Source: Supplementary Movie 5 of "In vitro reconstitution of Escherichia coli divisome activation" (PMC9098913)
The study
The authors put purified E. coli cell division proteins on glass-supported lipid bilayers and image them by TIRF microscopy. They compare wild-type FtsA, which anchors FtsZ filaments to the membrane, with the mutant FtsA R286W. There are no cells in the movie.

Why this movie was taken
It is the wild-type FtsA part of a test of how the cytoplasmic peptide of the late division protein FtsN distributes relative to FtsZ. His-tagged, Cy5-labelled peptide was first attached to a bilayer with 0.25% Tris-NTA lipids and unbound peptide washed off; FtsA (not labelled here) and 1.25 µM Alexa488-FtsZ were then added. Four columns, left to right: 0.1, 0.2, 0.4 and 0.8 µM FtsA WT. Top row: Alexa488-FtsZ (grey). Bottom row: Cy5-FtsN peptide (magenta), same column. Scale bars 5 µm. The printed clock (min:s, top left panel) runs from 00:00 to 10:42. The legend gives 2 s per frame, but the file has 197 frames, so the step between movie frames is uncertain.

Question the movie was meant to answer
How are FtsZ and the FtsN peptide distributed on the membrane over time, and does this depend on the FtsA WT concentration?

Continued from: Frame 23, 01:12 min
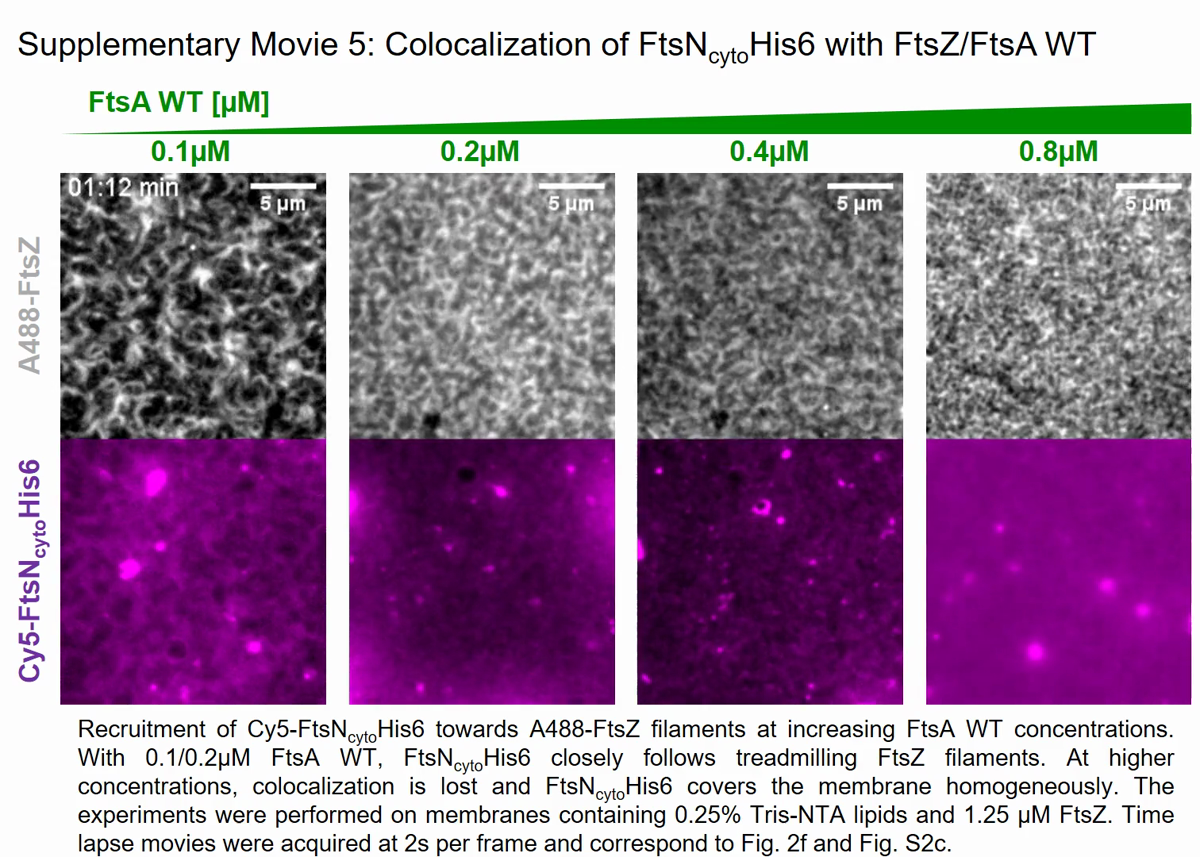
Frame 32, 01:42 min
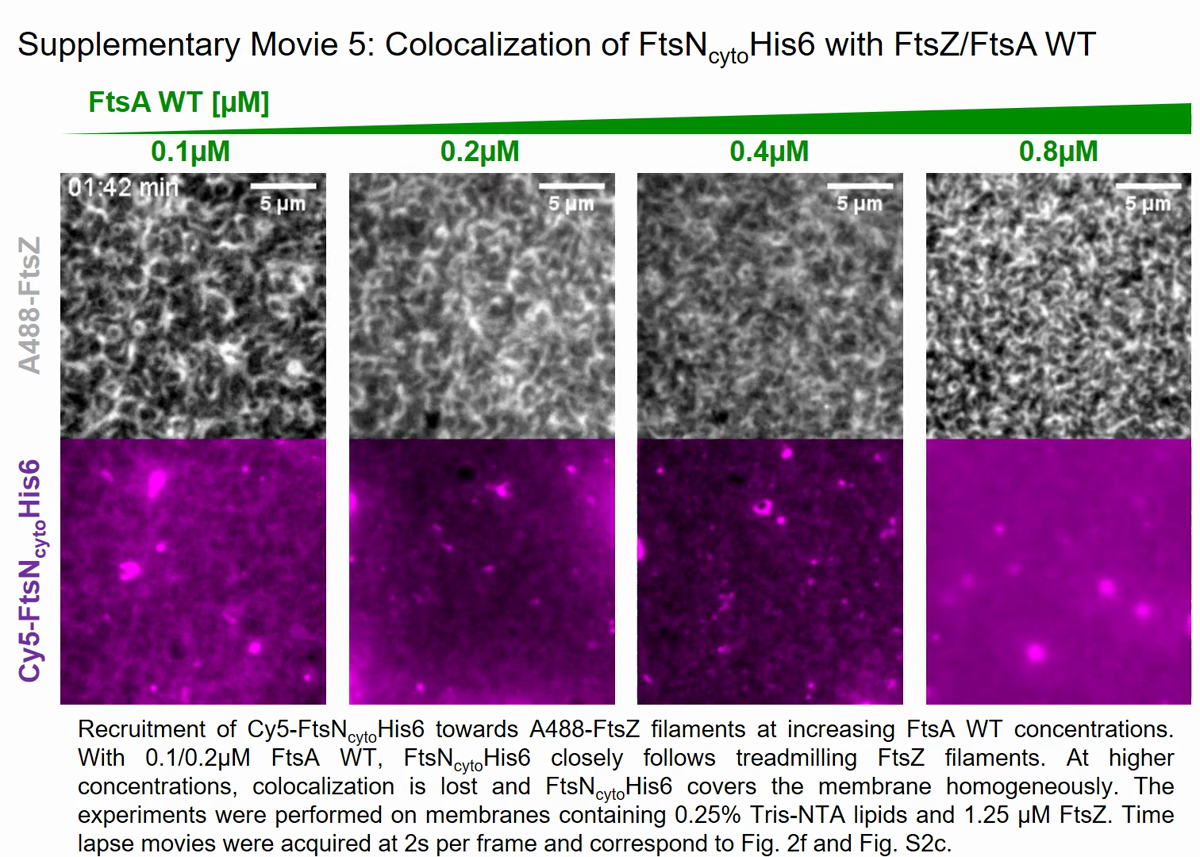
FtsZ is now turning over its network rather than simply covering the membrane. At 0.1 µM FtsA, strands shift and bright junctions break up while the long dark gap near the edge fills in. By 01:42 curved arcs and small loops about a micrometre wide are common. At 0.2 µM the strands become longer and clearer. Treadmilling probably drives this, with subunits leaving one end and rejoining elsewhere, and curved FtsZ on FtsA is known to form such swirls (PMC6016244). Single filament ends are not resolved, and sharper peptide spots at 0.2 µM show that focus contributes.

At 0.8 µM the FtsZ strands gain contrast between 01:24 and 01:42, most quickly near 01:32, but remain short and crowded. The peptide spots there hardly change, so bundling, FtsZ-channel focus or rescaling are all possible.

The peptide keeps following FtsZ as the network changes at 0.1 µM, where the aligned patterns still correlate at about 0.76. The match strengthens to about 0.68 at 0.2 µM and 0.60 at 0.4 µM, consistent with gathering at filament-bound FtsA. It also rises at 0.8 µM, from 0.16 to 0.29, but the peptide there varies by less than one per cent of its brightness, so the layer still looks smooth.

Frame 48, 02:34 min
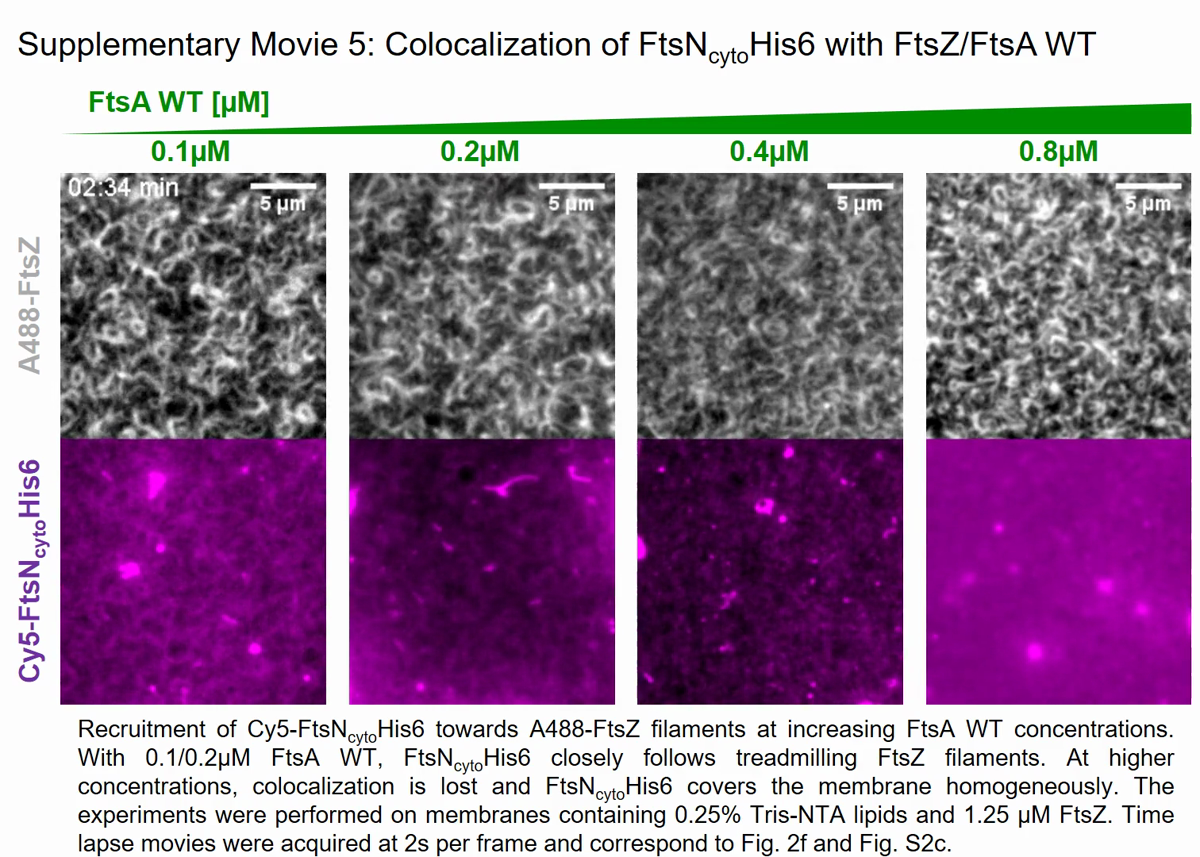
FtsZ keeps remodelling into longer, curved strands at every FtsA concentration while staying spread across the bilayer. At 0.1 µM, bright junctions disperse as arcs and small rings replace them. At 0.2 µM, a star-shaped bundle present around 01:52-01:58 breaks up, leaving clearer strands and rings. By 02:34 the short strands at 0.8 µM have opened into arcs and loops, with one straighter strand already several micrometres long, so high FtsA slows or masks this organisation rather than preventing it. Treadmilling with some bundling probably drives this.

The peptide follows the changing strands at 0.1 to 0.4 µM, with aligned patterns correlating at about 0.6-0.75. At 0.8 µM the match climbs to about 0.46, so peptide is slowly gathering near FtsZ there too. Its modulation is only about one per cent, against about seven at 0.1 µM, so most peptide remains evenly spread, either unbound or on binding sites beyond filaments.

At 0.2 µM, a peptide-rich spot sends out a curved process several micrometres long, mostly after 02:08. It is probably a lipid tubule growing from excess membrane, because it is far brighter than the filament-scale texture. FtsZ is also about 1.5-fold brighter along it than beside it, so extra membrane there probably carries tethered FtsZ as well as peptide.

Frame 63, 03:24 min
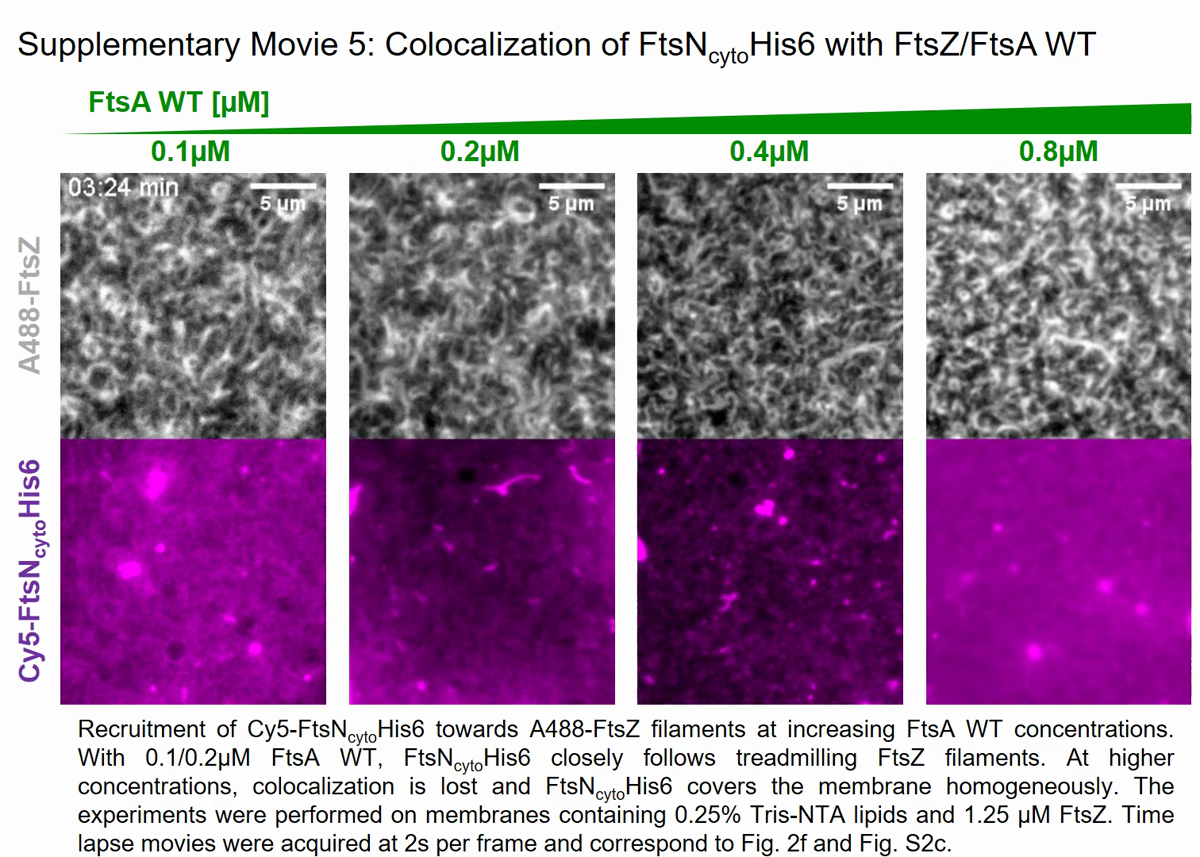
FtsZ keeps rearranging rather than settling. At 0.1 µM FtsA the coarse arcs of 02:34 give way to a mesh with rings about a micrometre or two wide. The apparent filling of its gaps after 03:08 is not convincing evidence of new polymer, because the peptide background brightens in step, as a shared change of focus or illumination would cause. The peptide there still follows the FtsZ strands, with aligned patterns correlating at about 0.76.

At 0.4 µM, FtsZ strands stand out sharply from their former haze by about 02:58, too abruptly to exclude refocusing. By 03:24 a longer, brighter strand several micrometres long crosses the mesh at 0.4 µM, probably filaments aligning into a bundle, while the one at 0.8 µM has persisted since before 02:34 and brightened. Much of the 0.8 µM network is also still recognisable 50 s later, whereas little of the 0.1 µM network is, so FtsZ turns over more slowly at the highest FtsA dose in this experiment.

At 0.8 µM the peptide looks smooth but is very slightly raised along the long strand and matches the whole FtsZ pattern at about 0.5. Most of it lies elsewhere, as expected if FtsA sites extend beyond filaments.

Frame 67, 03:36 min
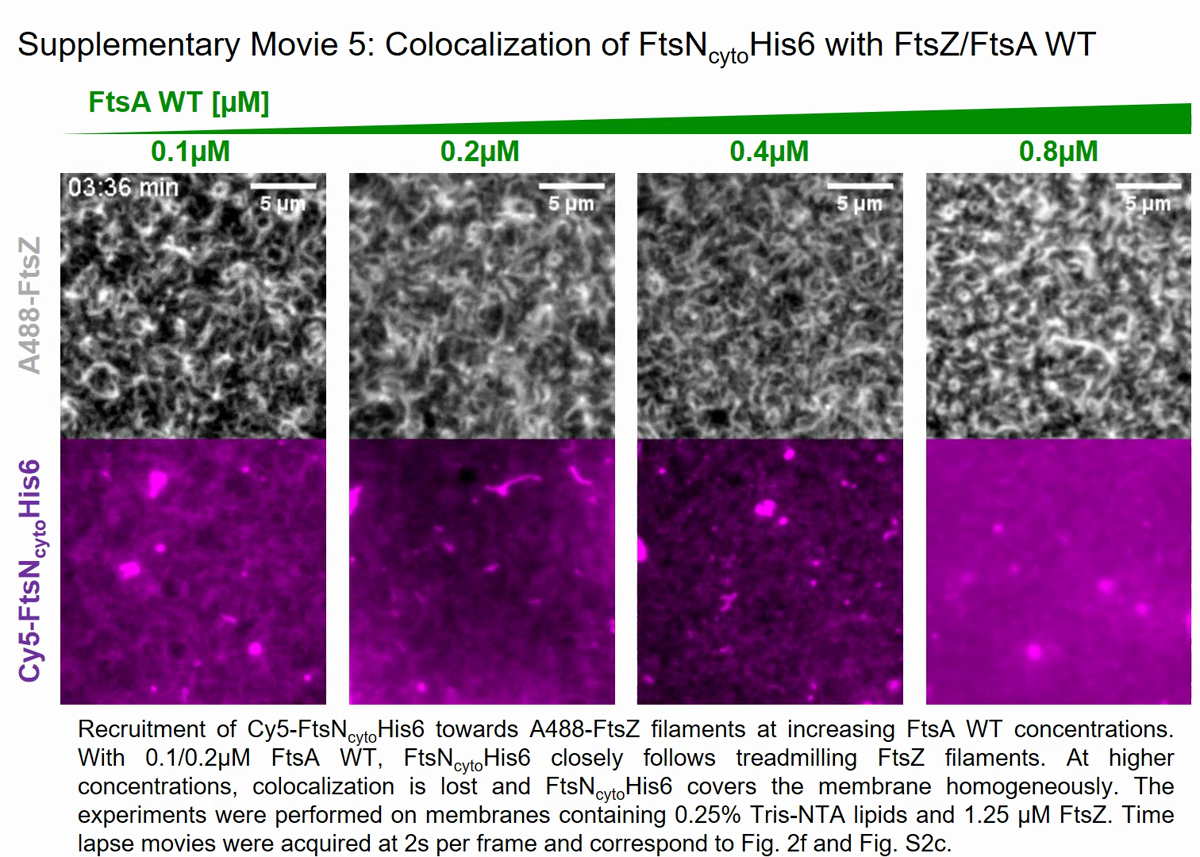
FtsZ at 0.1 µM FtsA is a network of thin arcs and closed rings with open membrane between them. Its haze clears into sharp strands and dark gaps mainly between 03:26 and 03:34, while the peptide background falls and the aggregates tighten in step, so the membrane has come back into focus and filaments have probably not left. One ring about 2 µm across keeps its place throughout, so the curved assembly outlasts these 12 s even if its subunits are exchanging by treadmilling.

With focus restored, the peptide's mesh at 0.1 µM is easier to see and still matches the FtsZ strands at about 0.76 after the channels are aligned. The peptide is also somewhat brighter on the rim of this ring than inside it. This supports gathering at filament-bound FtsA, although the modulation is shallow and much peptide remains between strands.

At 0.8 µM, a long FtsZ bundle persists under a peptide layer that is only very slightly raised along it, while the one at 0.4 µM becomes less distinct, probably by dispersing. At 0.2 µM, little changes.

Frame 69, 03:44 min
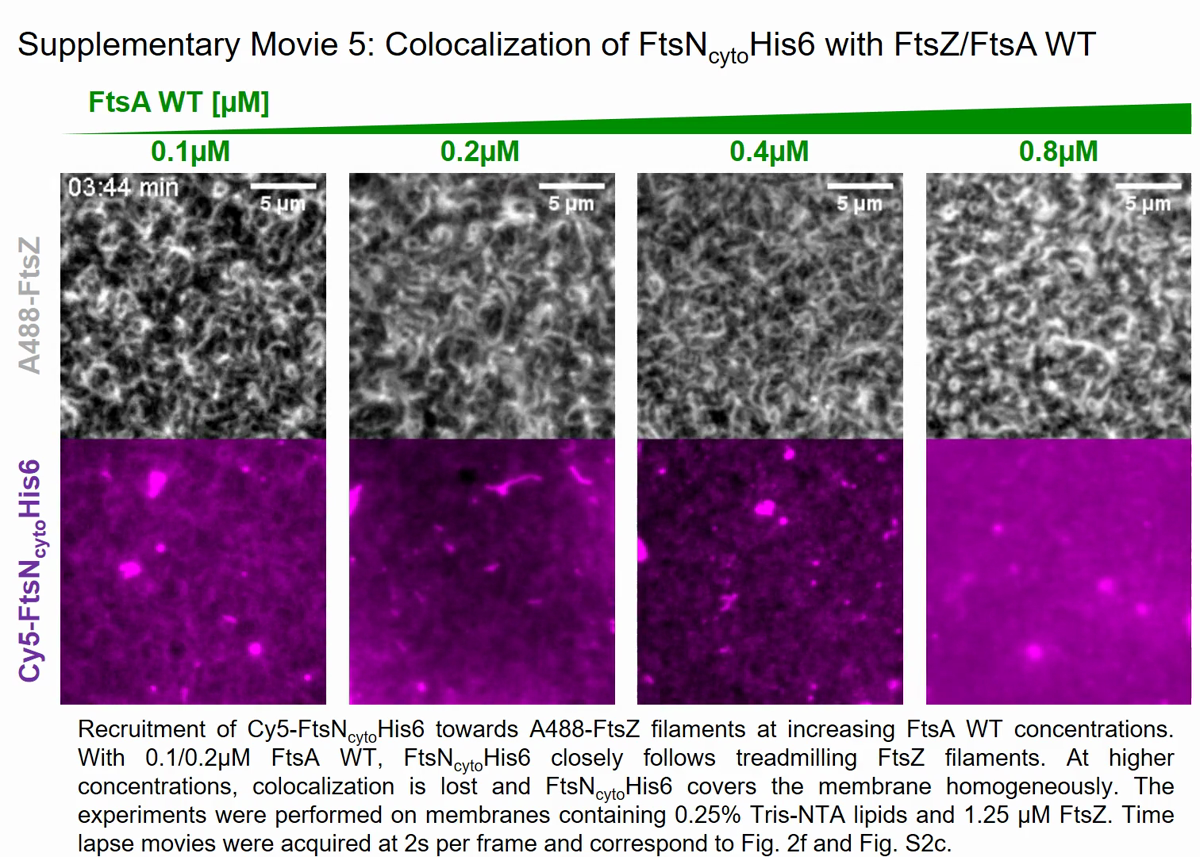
FtsZ at 0.1 µM FtsA continues to rebuild its network locally while overall coverage stays much the same. A bright short bundle dims as thinner arcs fill in around it, but the ring about 2 µm across is still there at 03:44, with its rim nearly as bright against its centre as at 03:36 although its outline is less even. Treadmilling probably redistributes polymer around such a rim, so the ring can outlast its neighbours, though filament direction is not resolved here.

At 03:40 the gaps in this network briefly turn almost black and then recover, with the peptide and its aggregates unchanged. This is probably a display-contrast jump, not FtsZ leaving and returning, so gap darkness is a poor measure of FtsZ density.

The peptide at 0.1 µM keeps a mesh that matches the FtsZ strands at about 0.74 once the channels are aligned, so it follows the network even though single filaments are hard to pair by eye. At 0.8 µM the long FtsZ bundle persists under a nearly even peptide layer. The other two mixtures change little.

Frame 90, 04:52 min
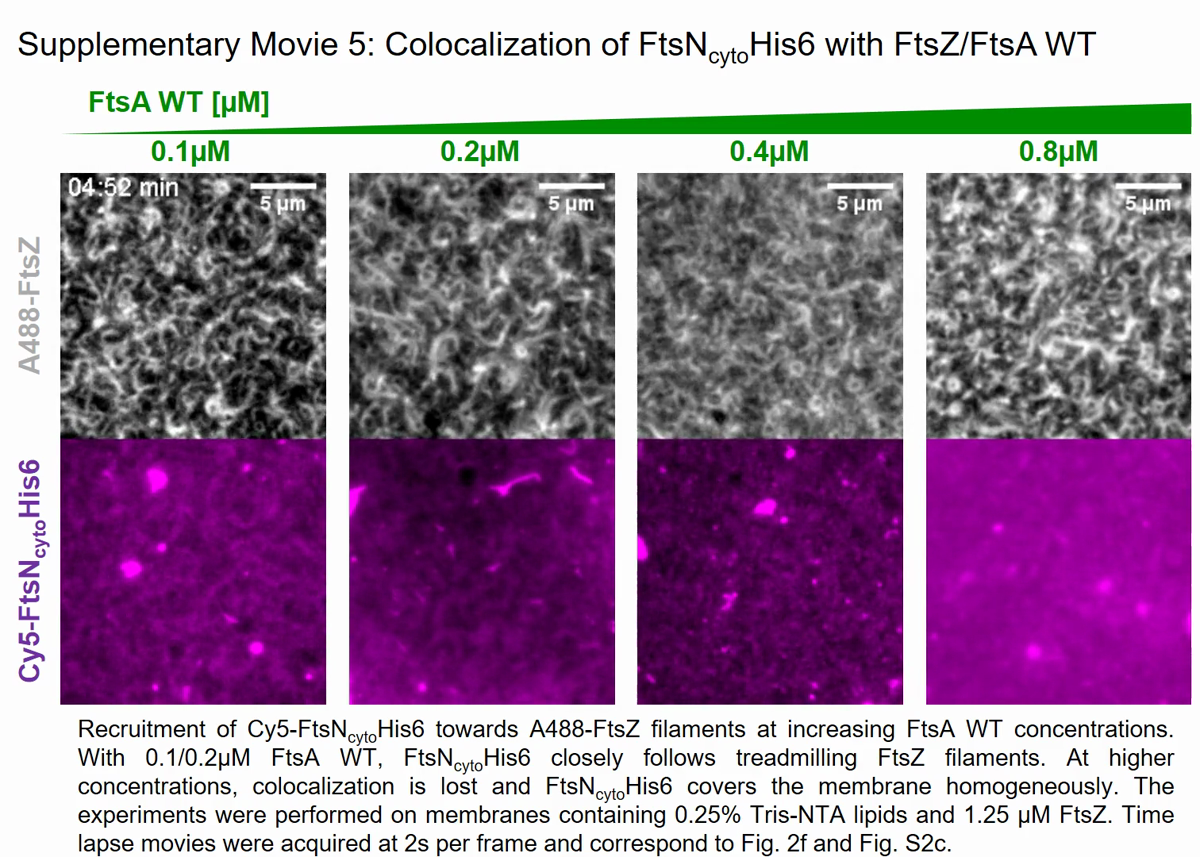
FtsZ keeps exchanging one set of arcs for another while staying spread across the bilayer, as expected of a network held by continual treadmilling. At 0.1 µM FtsA, a bright star-shaped junction near 03:56 loosens by about 04:30, and thinner, longer curved filaments take its place. By 04:52 some curl into a loop roughly 3 µm wide. At 0.2 µM, strands also become longer and more distinct.

The peptide follows this exchange. At 0.1 µM it forms a curved band around the new loop, offset by the same 0.4 µm that separates the two channels everywhere, and the aligned patterns correlate at about 0.74. The match is as good at 0.2 µM, about 0.77, and lower at 0.4 µM, about 0.58. Since FtsZ rearranges within this interval, peptide must be releasing and rebinding, or moving along, rather than staying where it first gathered.

At 0.8 µM change is slower: most of the 03:44 pattern is still recognisable at 04:52, and the long bundle fades only a little among short arcs and small rings. The peptide there looks smooth, yet its slight unevenness matches FtsZ at about 0.54. At 0.4 µM FtsZ looks hazier, which could be focus.

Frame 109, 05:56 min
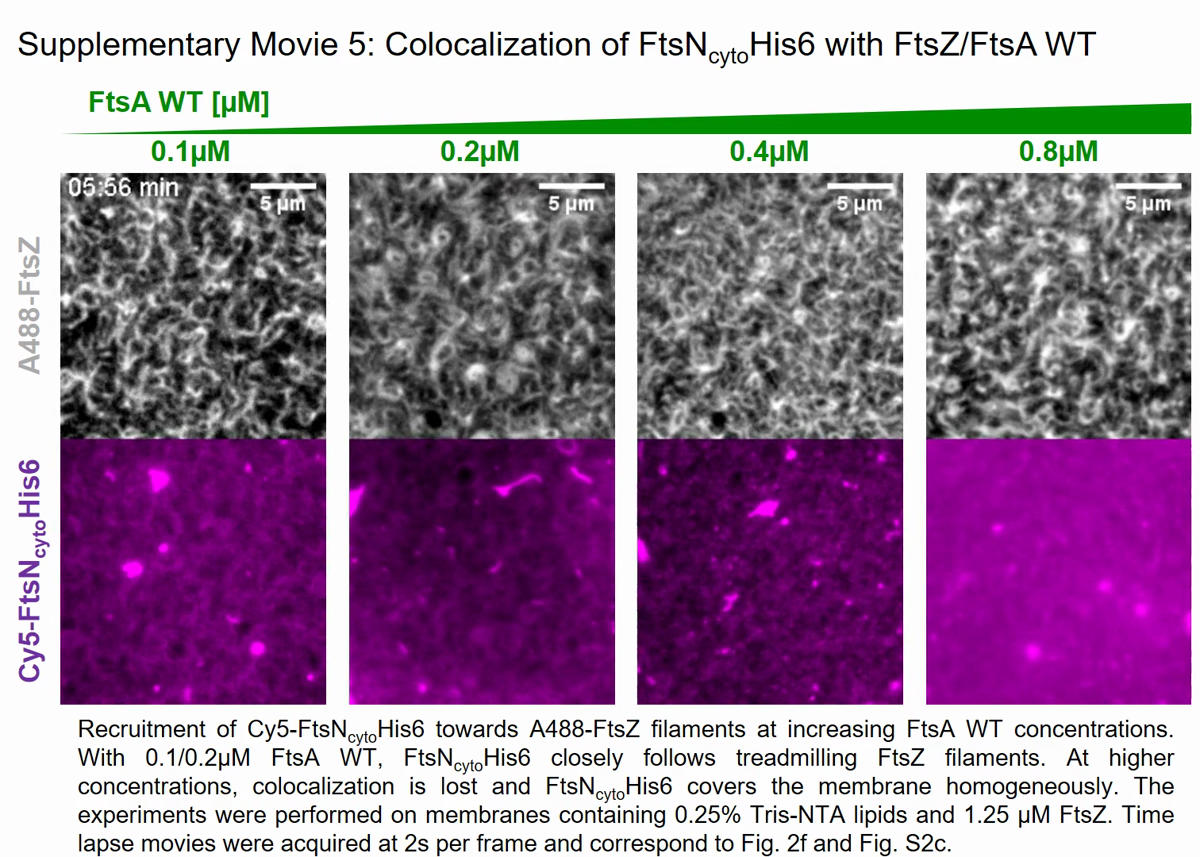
FtsZ is now curling into more compact rings at 0.2 µM FtsA while its network elsewhere keeps remodelling. The long straight bundle there at 04:52 breaks up early. Compact rings and a dense disc one to two micrometres wide remain recognisable from about 05:02 to 05:56, and a bright cluster nearby rounds up by the end. Filaments treadmilling around a closed path could keep such rings in place while their subunits exchange.

The peptide is raised at the persistent disc, and across the 0.2 µM field its pattern matches FtsZ at about 0.79 once the channels are aligned. At 0.1 µM the large loop has been replaced by short arcs and its peptide band has gone too, while the overall match stays at about 0.73. That joint loss fits reversible gathering at filament-bound FtsA.

FtsZ at 0.4 µM sharpens from haze into a dense mesh that the peptide follows at about 0.59. FtsZ at 0.8 µM keeps most of its pattern through this minute, adding small rings and clusters. The peptide there still looks smooth, varying by under two per cent, though that slight variation follows FtsZ at about 0.56.

